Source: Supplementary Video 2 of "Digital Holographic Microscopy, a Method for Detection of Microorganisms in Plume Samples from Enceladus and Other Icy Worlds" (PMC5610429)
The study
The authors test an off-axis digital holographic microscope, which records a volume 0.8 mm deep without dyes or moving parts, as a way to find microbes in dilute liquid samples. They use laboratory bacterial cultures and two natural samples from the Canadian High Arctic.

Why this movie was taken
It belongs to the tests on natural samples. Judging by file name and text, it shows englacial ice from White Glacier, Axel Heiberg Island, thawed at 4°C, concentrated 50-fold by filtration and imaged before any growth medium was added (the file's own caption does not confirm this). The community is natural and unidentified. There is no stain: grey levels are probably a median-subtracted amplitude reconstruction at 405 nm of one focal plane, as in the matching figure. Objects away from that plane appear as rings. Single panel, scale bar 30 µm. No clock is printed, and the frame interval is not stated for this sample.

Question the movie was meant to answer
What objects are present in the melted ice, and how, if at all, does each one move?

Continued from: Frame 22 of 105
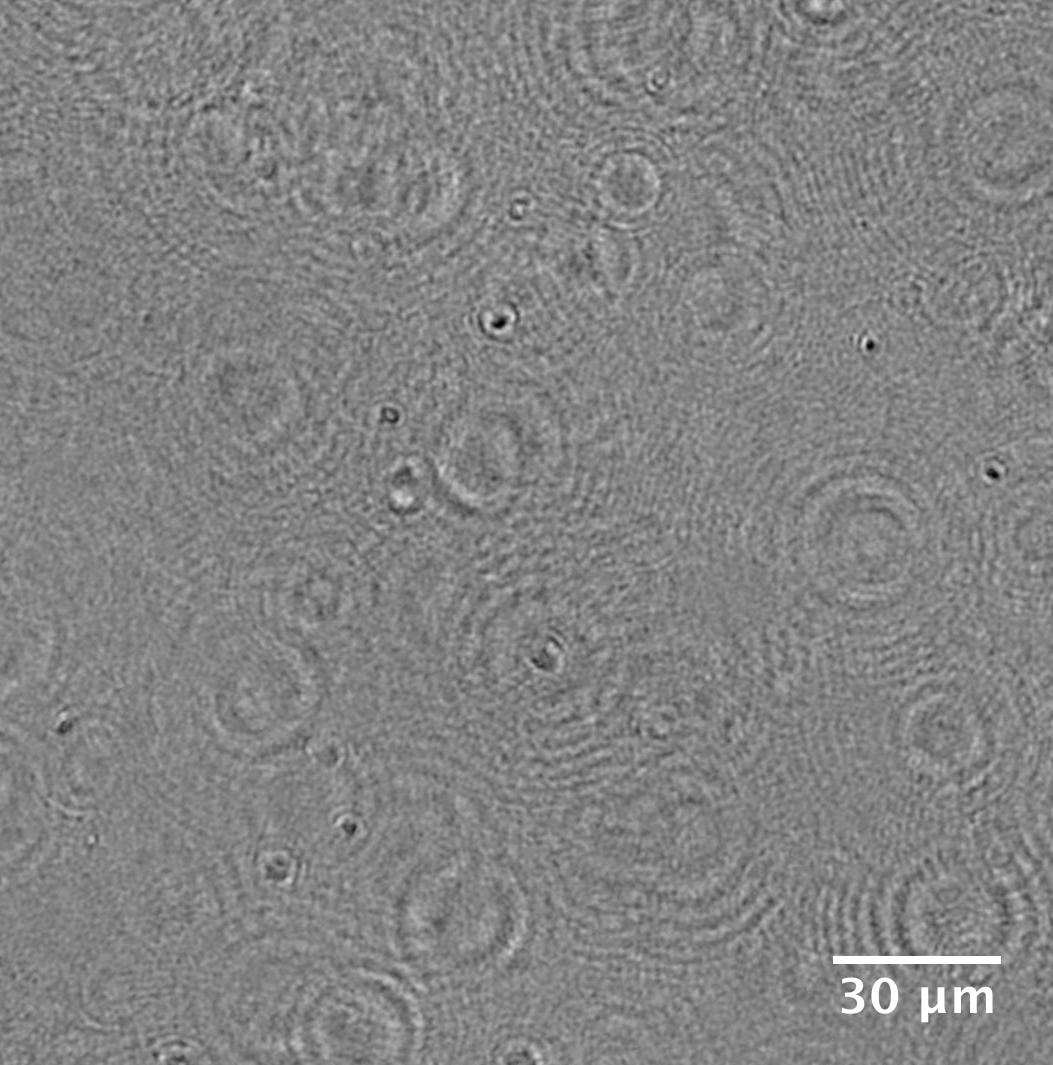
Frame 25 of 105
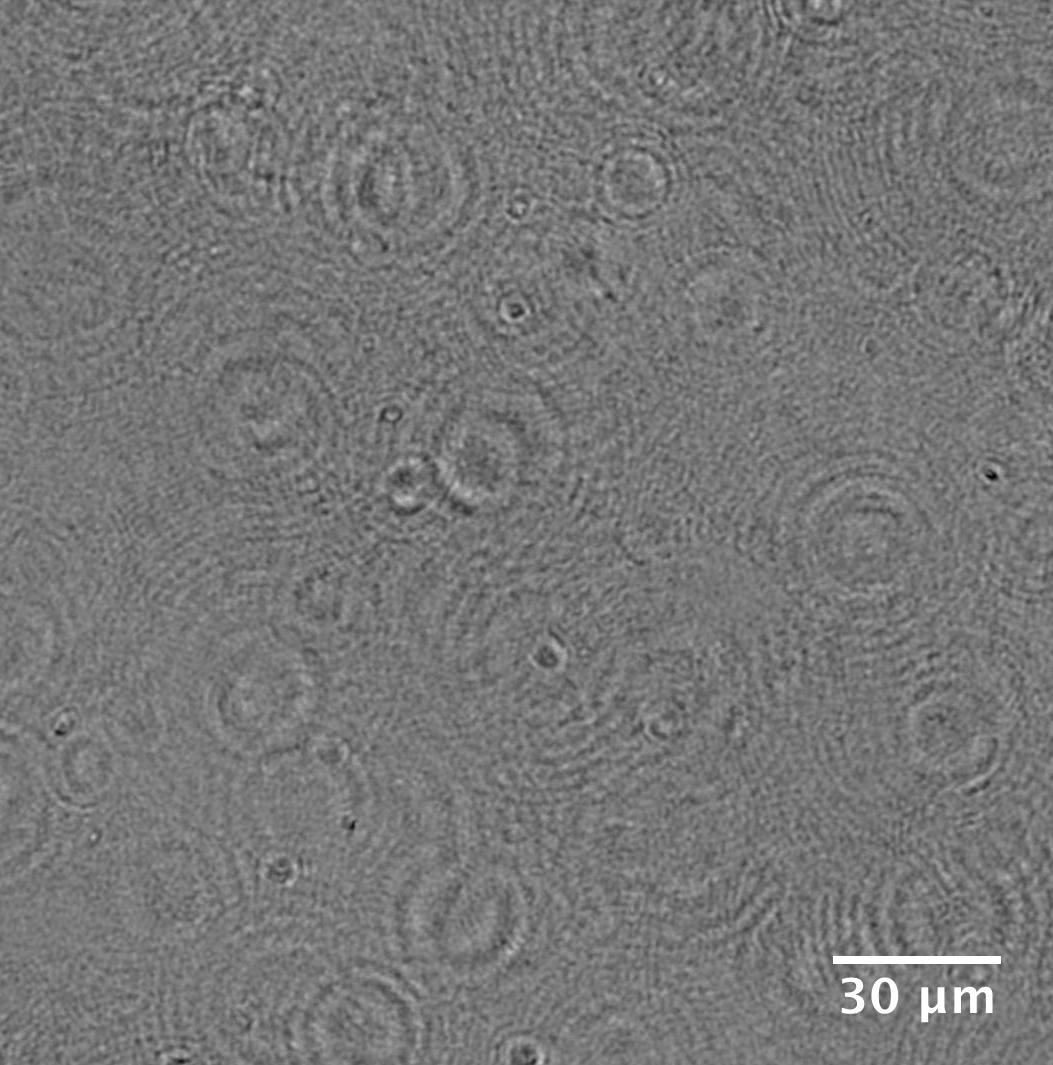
The likely swimmer is still under way and its pace is holding, as expected of a cell with steady propulsion. It advances about 3.5 µm, away from its old neighbour and toward the right and top of the field. Frame 23 repeats frame 22, so that is about 1.7 µm per new image, against about 1.6 over the previous interval. Distance growing in proportion to time fits swimming better than diffusion, where it would grow only with the square root of time. The cell's dark core softens and a ring forms around it, so it is probably shifting in depth again or turning as it swims.

The old neighbour fades and partly returns without travelling, probably through thermal motion in depth or a turn. The recently sharpened spot at the upper right almost vanishes where it stood. Diffusion or sinking through the thin focal layer would do this, although swimming straight along the depth axis cannot be excluded. The other resolved bodies stay within about 1 µm and show no motility.

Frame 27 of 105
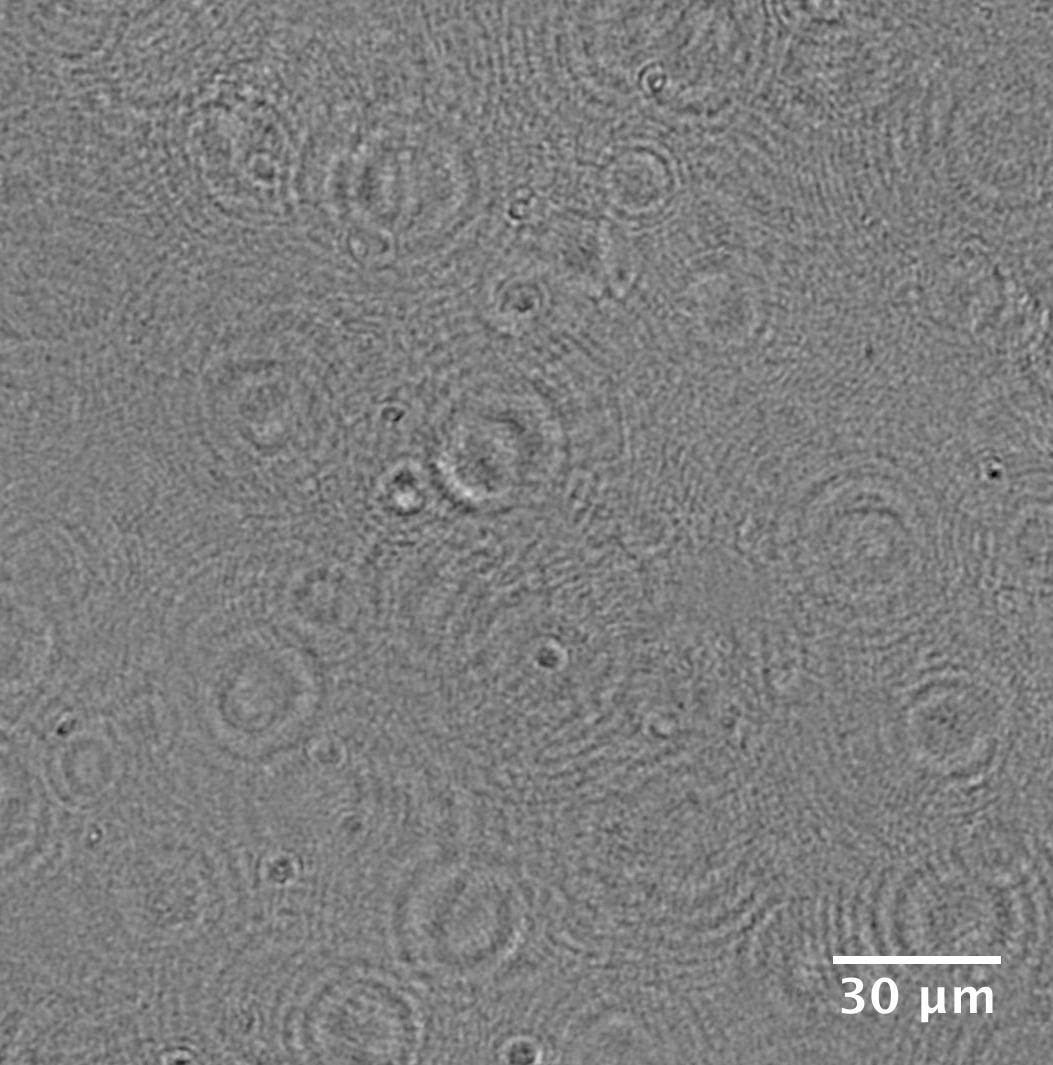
The likely swimmer keeps its pace and heading, so its propulsion appears steady. It advances about 2 µm toward the right and top of the field. Frame 26 repeats frame 25, so this is a single real step, close to its earlier ones. Its core dims further while its ring widens from about 6 to 9 µm, so the cell is probably moving farther from the focal plane as it swims. The ring is not a change in body size, and the cell may also be turning.

The old neighbour sharpens again within about 0.5 µm of its place. This supports small changes in depth or orientation rather than travel. The dark spot in the lower left nearly vanishes where it stood, while a faint body near the top gains a clear core and ring with at most about 1 µm of sideways shift. Thermal motion in depth explains both, whether they are dormant cells or grains. A small ringed body becomes visible at the upper left, but its origin cannot be traced.

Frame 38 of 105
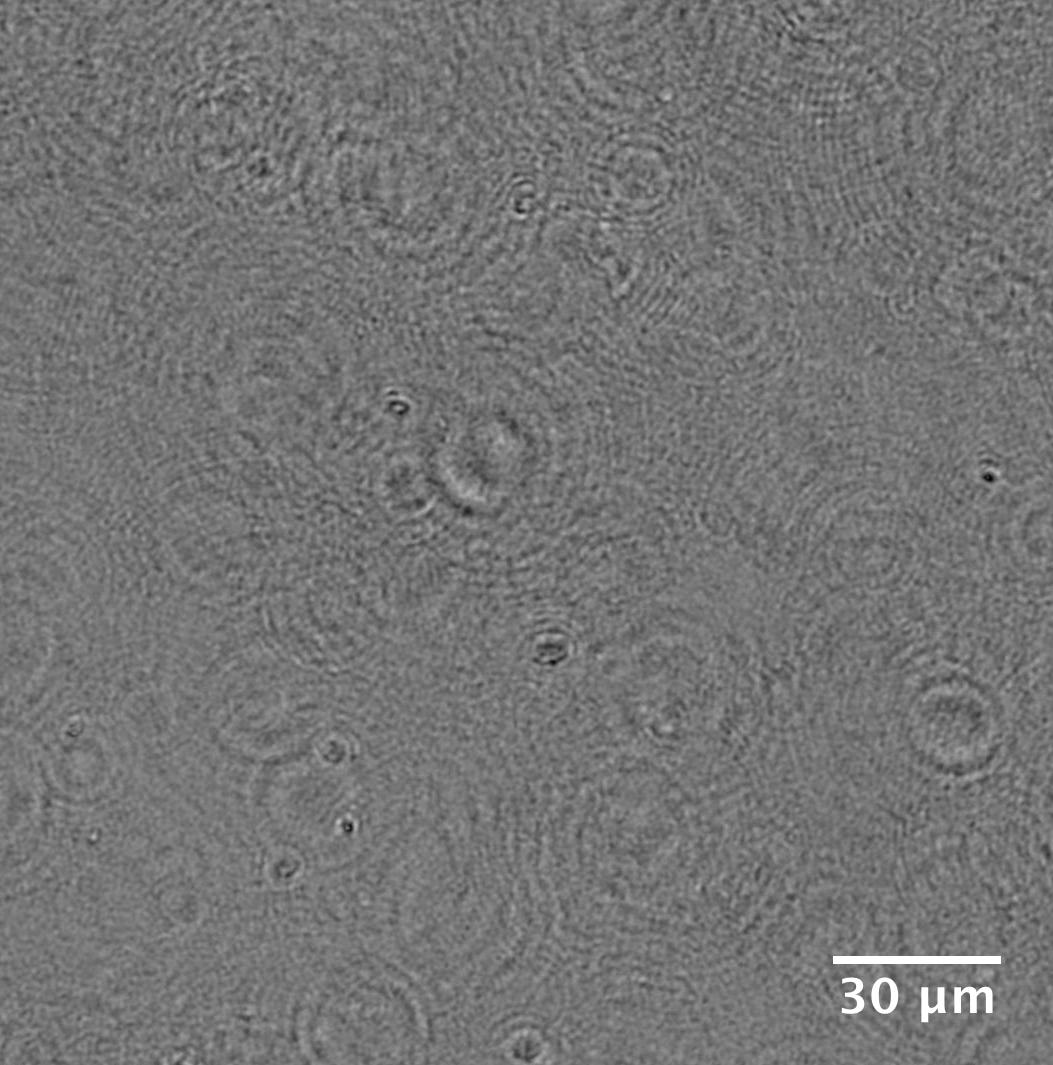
The likely swimmer is still crossing the water on its own course, then fades from the focal layer. Between frames 27 and 36 it travels about 13 µm toward the right and top of the field, roughly 2.1 µm per new image once the repeated frames are left out. Its old neighbour shifts only about 1–2 µm, so steady propulsion remains the best explanation, with flagella still inferred. I read the cell as moving away from focus, but its core sharpens around frames 31–33, so that excursion reversed. It then softens and has no clear core by frame 38, near a faint, irregular body. Further movement in depth or overlap with that body could hide it; nothing shows that it stopped.

The lower-left spot that faded returns in place, while an upper-left body sharpens and fades where it stands. Small thermal shifts in depth or turns explain both, whether they are dormant cells or grains. No second swimmer is evident.

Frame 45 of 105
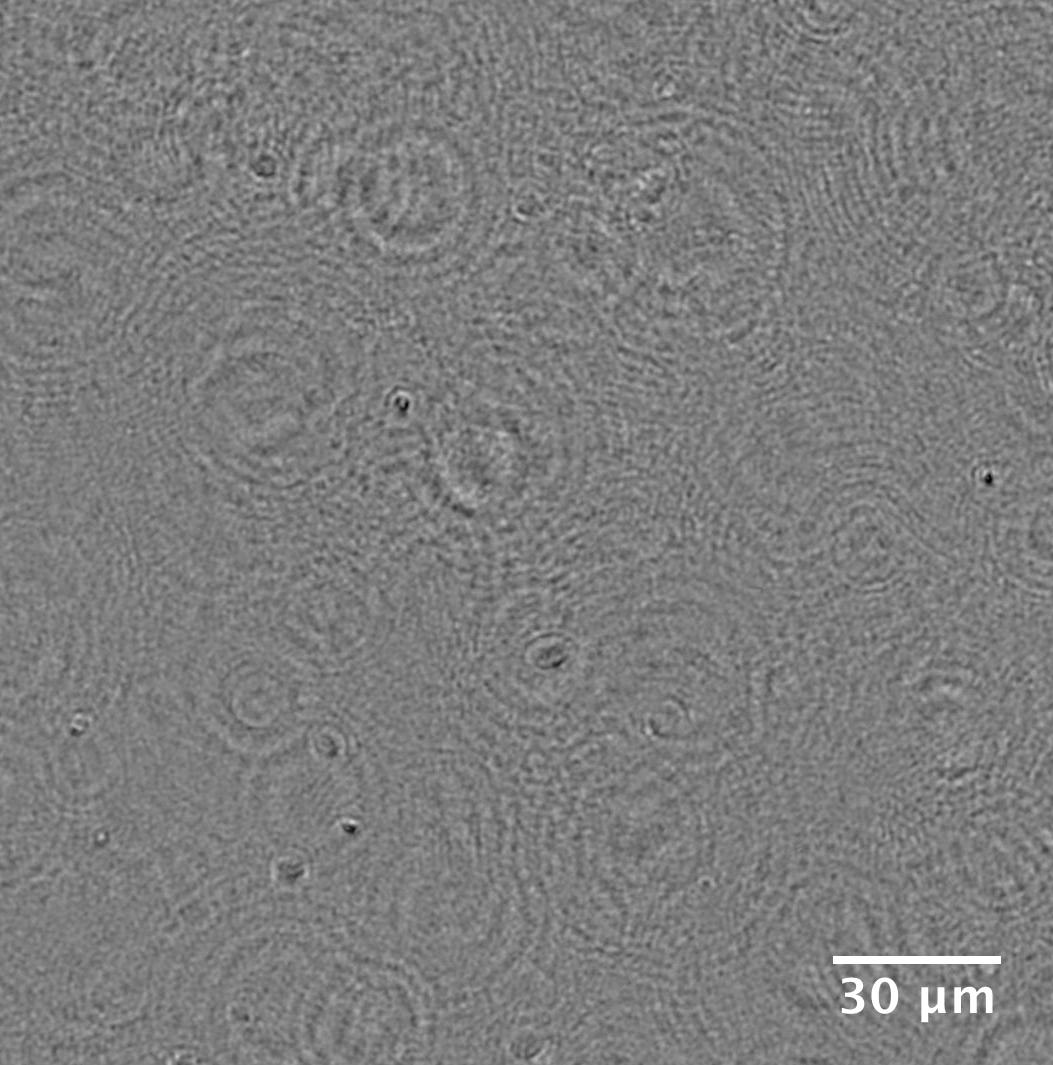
The likely swimmer has not stopped: it comes out from beside the irregular body on its old line. A faint dark spot is visible there at frame 39 and becomes a sharp core at frame 41, about 9 µm beyond where the cell was last clear at frame 36. That is four new images at about 2.3 µm each, its usual pace, so another particle drifting into focus is unlikely. The core weakens again by frame 43, but a trace keeps advancing about 1.5–2 µm per new image until it merges with another particle's rings at frame 45. The cell therefore seems to swim steadily while wandering in depth, with overlapping rings adding to the fading.

Its old neighbour sharpens within about 1 µm of its place, and most other compact bodies shift little. The large ring pattern at the right weakens without travelling, so its source probably changed depth or orientation. None of these shows motility, and dormant cells would look like grains.

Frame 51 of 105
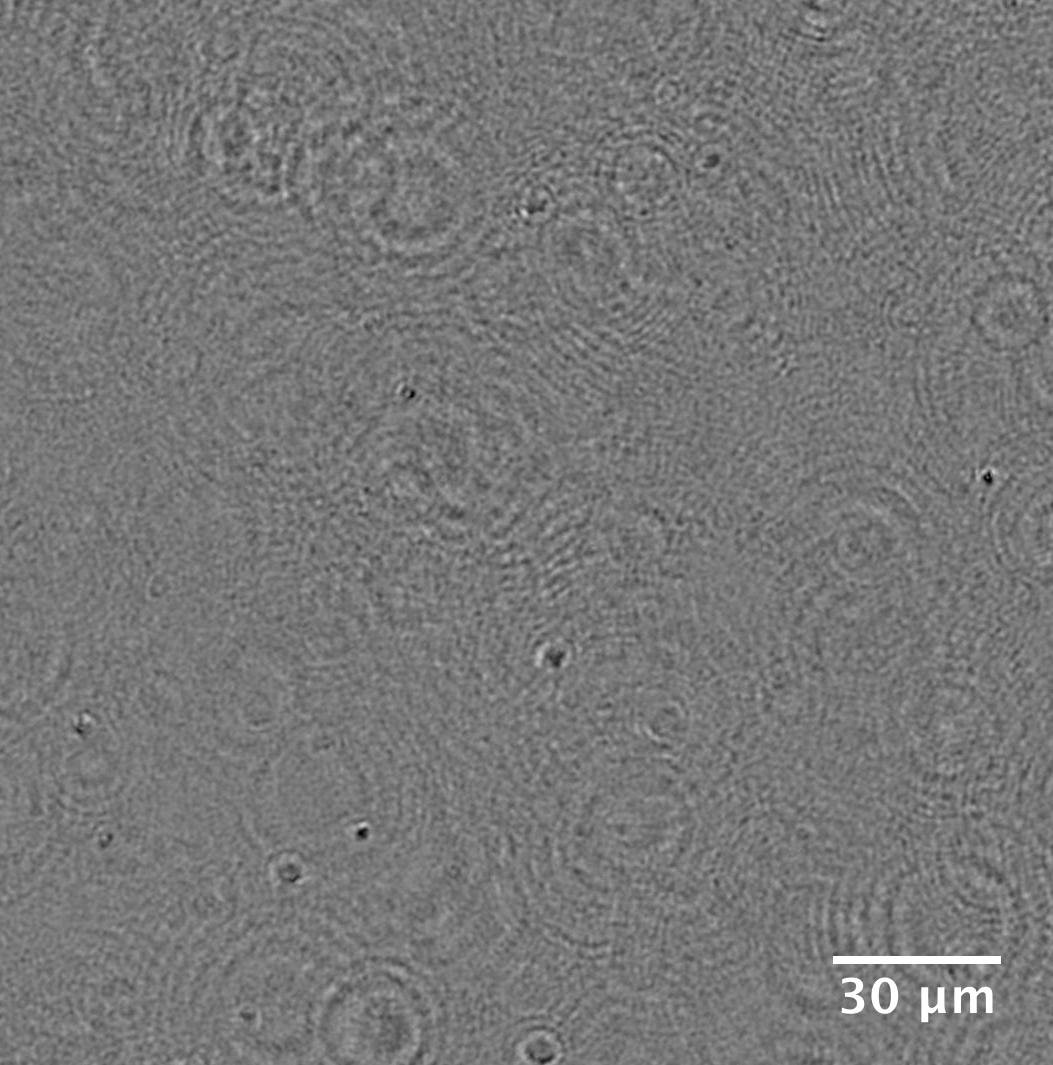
The likely swimmer is back in focus and still moving on the old heading. A dark body emerges from the overlapping rings just where the faint trace led, and travels about 14 µm between frames 46 and 51, toward the right and top of the field. A compact body 20–30 µm away shifts only about 1–2 µm, so flow cannot carry the traveller.

Progress is about 2.3 µm per new image up to frame 49, close to the earlier pace, then about 7 µm in one step. A burst of swimming is possible, but the whole field of ring patterns changes abruptly at that step and several other bodies also jump by about 1 µm, so lost recording time explains it better. At its usual pace the cell would need three or four image intervals to cover that distance. The heading does not change across the gap, which supports one cell on both sides.

The central body changes from an oval ring to a compact core almost in place, as a turn or small depth shift would produce. Other resolved bodies move at most about 2.5 µm, giving no clear second swimmer.

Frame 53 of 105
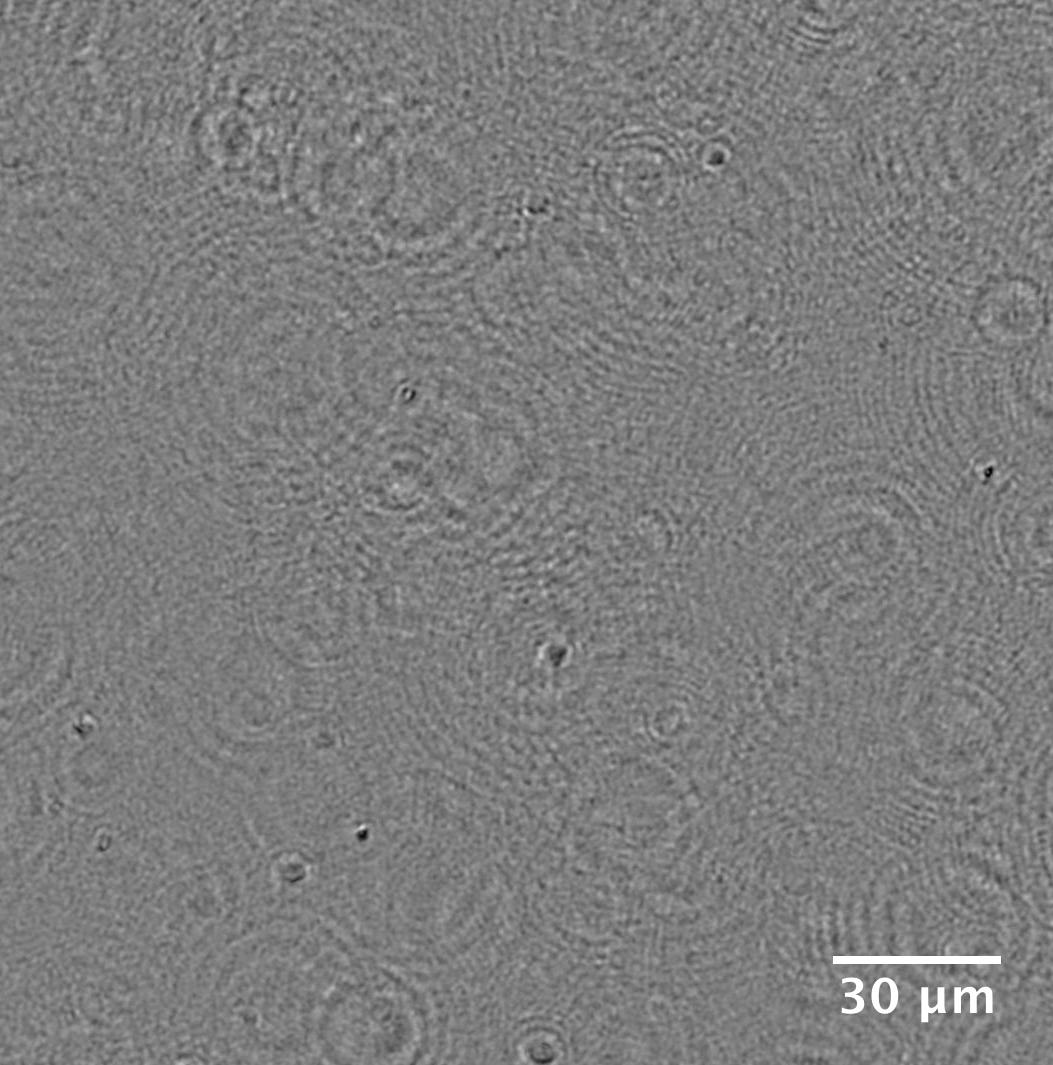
The likely swimmer makes one short step, too little by itself to show propulsion or a real slowdown. Frame 52 repeats frame 51, so only one new image separates the two, and the dark body in the upper part moves about 1 µm, still toward the right and top of the field. Its usual step is about 2 µm, but single steps along this track have ranged from under 1 µm to about 4 µm, partly because changing focus shifts the apparent centre. Its core gains a clearer bright ring, so it has probably moved in depth or turned, and swimming partly along the depth axis would shorten the visible step. A brief pause is also possible.

The old neighbour and the lower-left bodies stay within about 0.5 µm, so any flow is too weak to show over this step. The irregular body in the upper part loses contrast in place, and a ring pattern strengthens below the old neighbour. Thermal shifts in depth or orientation explain both without requiring living cells.

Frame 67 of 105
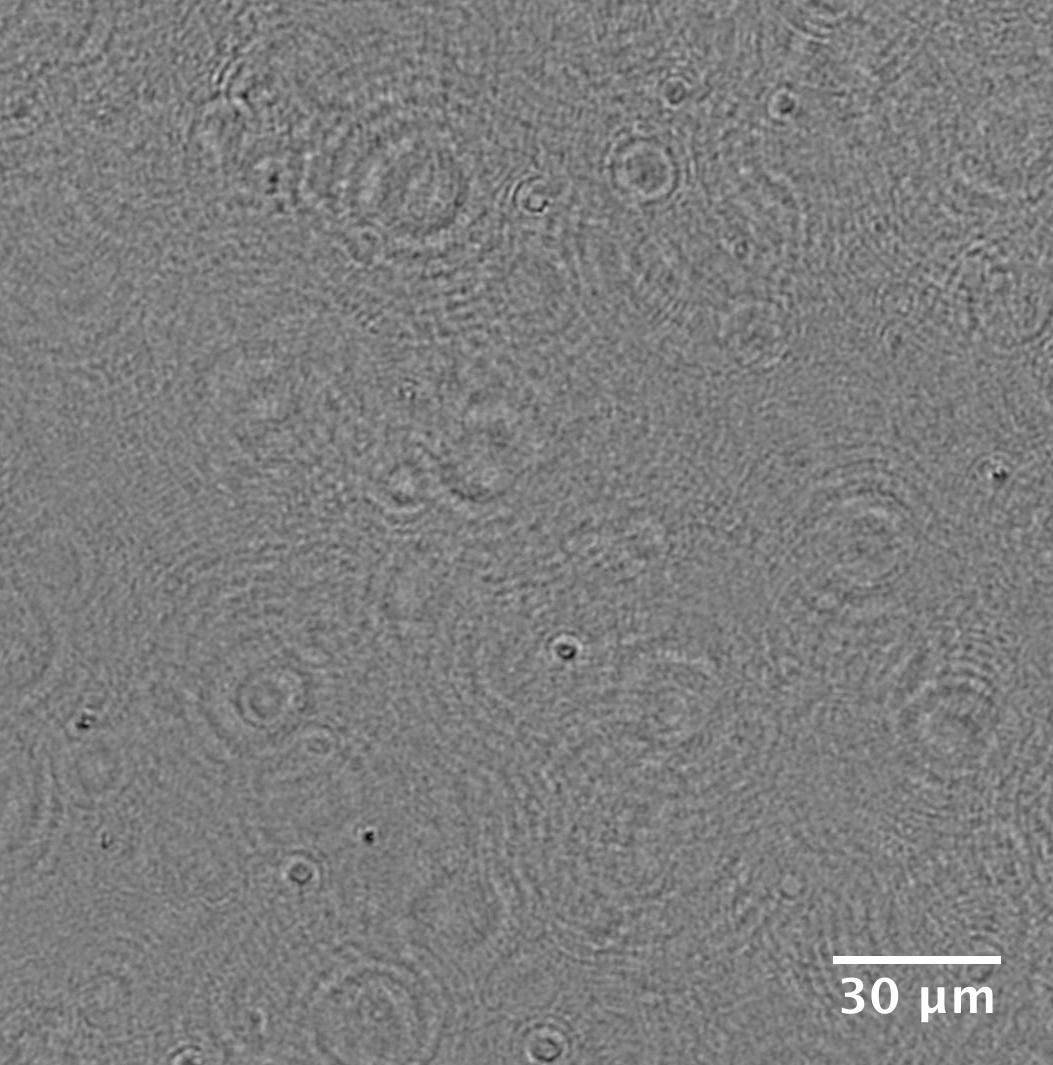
The likely swimmer keeps travelling along the same heading, so the short steps around frames 51–55 were brief. The body in the upper part moves only about 1 µm by frame 55, then nearly 3 µm to frame 57, where it has a sharp core and ring. It stays traceable through frames 58–61, is faint at 62, and is clear again from 63 to 67. The whole displacement is about 15 µm, or 1.9 µm per new image, matching the earlier pace. Uneven single steps with a steady average fit a cell swimming partly in and out of the focal plane.

Several compact bodies shift 1–2 µm, mostly rightward, so a weak drift may add to thermal jostling, but it is far too small to carry the swimmer.

The irregular body changes from dark to a bright core with arcs while staying in place, and the old neighbour fades where it stands, as small depth shifts or turns would produce. A ringed body sharpens near the swimmer, close to where one stood near the top edge at frame 27. It is probably that particle returning to focus, not a second swimmer.

